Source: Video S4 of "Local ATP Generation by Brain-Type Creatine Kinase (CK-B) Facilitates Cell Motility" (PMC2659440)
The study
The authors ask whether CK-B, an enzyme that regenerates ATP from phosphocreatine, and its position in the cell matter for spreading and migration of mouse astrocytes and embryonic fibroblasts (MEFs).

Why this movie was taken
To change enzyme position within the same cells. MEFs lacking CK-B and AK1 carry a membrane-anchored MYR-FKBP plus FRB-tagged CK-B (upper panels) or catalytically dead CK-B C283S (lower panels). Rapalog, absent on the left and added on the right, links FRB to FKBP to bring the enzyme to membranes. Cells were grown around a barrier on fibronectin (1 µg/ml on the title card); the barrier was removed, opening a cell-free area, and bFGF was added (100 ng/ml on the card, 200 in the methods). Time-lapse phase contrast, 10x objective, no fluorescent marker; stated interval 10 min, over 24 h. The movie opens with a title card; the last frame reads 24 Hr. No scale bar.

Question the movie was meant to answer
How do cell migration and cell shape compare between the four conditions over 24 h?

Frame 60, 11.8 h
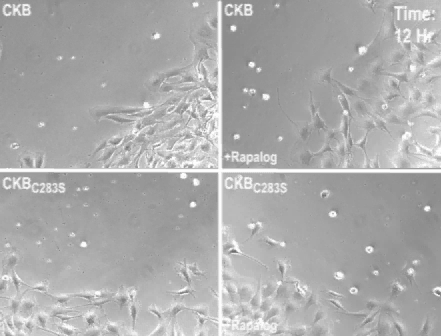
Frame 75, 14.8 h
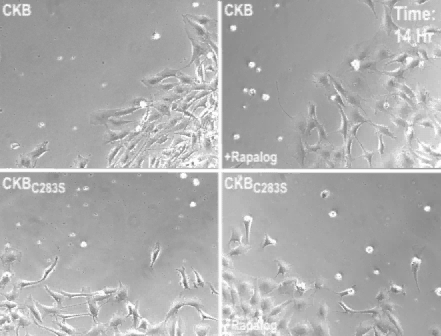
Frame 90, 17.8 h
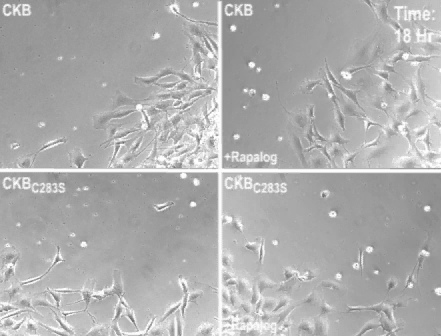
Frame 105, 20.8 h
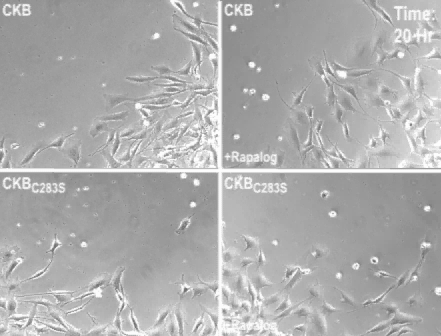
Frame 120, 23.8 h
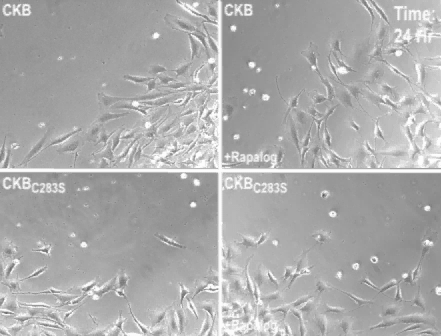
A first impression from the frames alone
A dead-looking body is picked up near 10 h and carried outward to 24 h, giving a built-in tracer of front advance. Seen: the body stays put for about 9-10 h, until front cells reach it. It then moves outward in small, mostly same-direction steps to the end, at the tip or along the side of front cells, by very roughly a quarter of the panel width (read from contact sheets). Other bodies in open space of the same panel do not move, so drift or flow is unlikely. The notes describe carried bodies only for C283S plus rapalog, so this is not specific to inactive enzyme. The body keeps advancing from 12 to 20 h, when the notes say the front gains little. Inference: it is bound to a moving cell surface or handed between cells, so transport or traction continued while the outline barely moved. Dead-cell clearance by fibroblasts is known, but only carriage is visible here.

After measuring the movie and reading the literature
Migrating fibroblast carries a round body outward
One small bright body that had stayed fixed for over nine hours was reached by migrating fibroblasts and then moved about 200 micrometres outward at roughly cell speed, behind the leading edge, so it does not report the advance of the front; how it was held is untested.

What cannot be tested comes first: there is no membrane or death marker, so how the body is held, by which cell, and whether it is dead are unknown. The proposed use as a tracer of front advance was tested and failed.

What is seen is one body. In the CK-B plus rapalog panel a small bright round body lies in the gap when the barrier is removed. It stays in place, with a scatter of about a quarter pixel, for over nine hours, until fibroblasts reach it. From frame 49-50 it moves to the end of the film, 54 pixels outward, a quarter of the panel width. At about 4 um per pixel, my estimate from the Fig 7C bar, this is roughly 215 um, or 15 um per hour; the paper's tracked cells in this condition average 18. Seven of seven open-space bodies shift by less than a pixel, so drift is excluded, and the link past a second nearby body holds frame by frame.

The best explanation is ordinary: a rounded cell or corpse sticks to moving fibroblasts and is towed. One body each in the MEF-CKB and AK1 plus cyclocreatine panels is also carried outward, so it is unlikely to need rapalog or CK-B, though rates were not compared. In a rough automatic scan of this movie 0 of 14 untouched and 12 of 15 touched bodies moved; in the other movies 3 of 13 and 5 of 8. The exceptions matter: some touched bodies stay, four of the twelve movers shift before the contact score fires, and the three untouched movers are all in the astrocyte movie, where the score misses faint cells. Contact is associated with movement but is not sufficient.

As a tracer the body misleads. At pick-up the outline is already 30-40 pixels beyond it. Between frames 62 and 98 the outline gains about 8 pixels and the body about 32, and it ends still behind. Followers closing up on leaders would do this (inference); traction was not measured.

One stretch stays open. At frames 64-73 the body moves about 17 pixels past the adjoining cell while the junction ahead of that cell stays still. Handover, pushing and sliding all fit.

The source prints what I take to be this body in Fig S4B, without comment in the passages read. The nearest opened paper has astrocytes adhering to and dragging corpses; amoebae carry beads that are still until touched. What remains new is one outward ride on a fibroblast front: a new case of a known kind.

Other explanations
1. Handover between two cells at frames 64-73, within overall carriage: about 40%. For: the body lies where two cells meet. Against: no boundary is visible.
2. Forward movement along one cell's surface at those frames: about 20%. For: it goes about 17 px past the adjoining cell while the junction ahead stays put. Against: attached particles classically move rearward on lamellae (established knowledge), and pushing fits equally well.
3. Engulfment: about 15%. Against: bright, round and halo-ringed to 24 h; a bright sphere beside the tail base in Fig S4B. Not excluded.
4. Live rounded cell moving by itself: about 5-10%. Against: immobile for over 9 h and never spreads; no viability marker exists.
5. Tracking error, drift or flow: under 3%.
6. CK-B or rapalog specific: about 5%. One carried body each in MEF-CKB without rapalog and in MEF-AK1 argues against it; rates were not compared between conditions.

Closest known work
Nearest: PMC3312890 (passages opened). Astrocytes adhere to dead cells with their processes and drag them to the cell body, then engulf them. Same: contact, then dragging, in time-lapse culture. Differs: injury culture, cargo drawn inward and eaten. Left as new: only that a MEF front can move such a body outward for about 14 h, one event in this panel.

PMC6364505 (passages opened): motile Dictyostelium carry microparticles that are stationary until touched, at moderately less than free-cell speed. Differs: amoebae, synthetic beads.

PMC6796833 (passages opened): NIH3T3 cells engulf dying NIH3T3 cells; uptake, not carriage.

PMC2195451 (passages opened): phagokinetic tracks, cells clear 340 nm beads; cites Albrecht-Buehler's 3T3 work. Differs: small beads, track readout.

PMC5712531 (not opened, abstract): fibroblasts as non-professional phagocytes.

PMC2659440 (source): prints the body, does not discuss it in the passages read.

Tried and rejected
Mislinking: checked in consecutive frames, rejected. Drift and flow: rejected by 7 of 7 fixed bodies. Tracer of front advance: came out against. First all-movie scan failed, rerun; it loses low-contrast bodies, two C283S tracks merge and its contact score is texture-based, so cases were viewed. In the S3 YFP panel, touched bodies are mostly lost among cells and show no clear carriage. C283S carriage rests on automatic tracks and coarse frames, not on a frame-by-frame link. Panel-wide area includes labels and debris. Tests that cannot be run here: membrane or death marker, added beads, original-resolution frames.

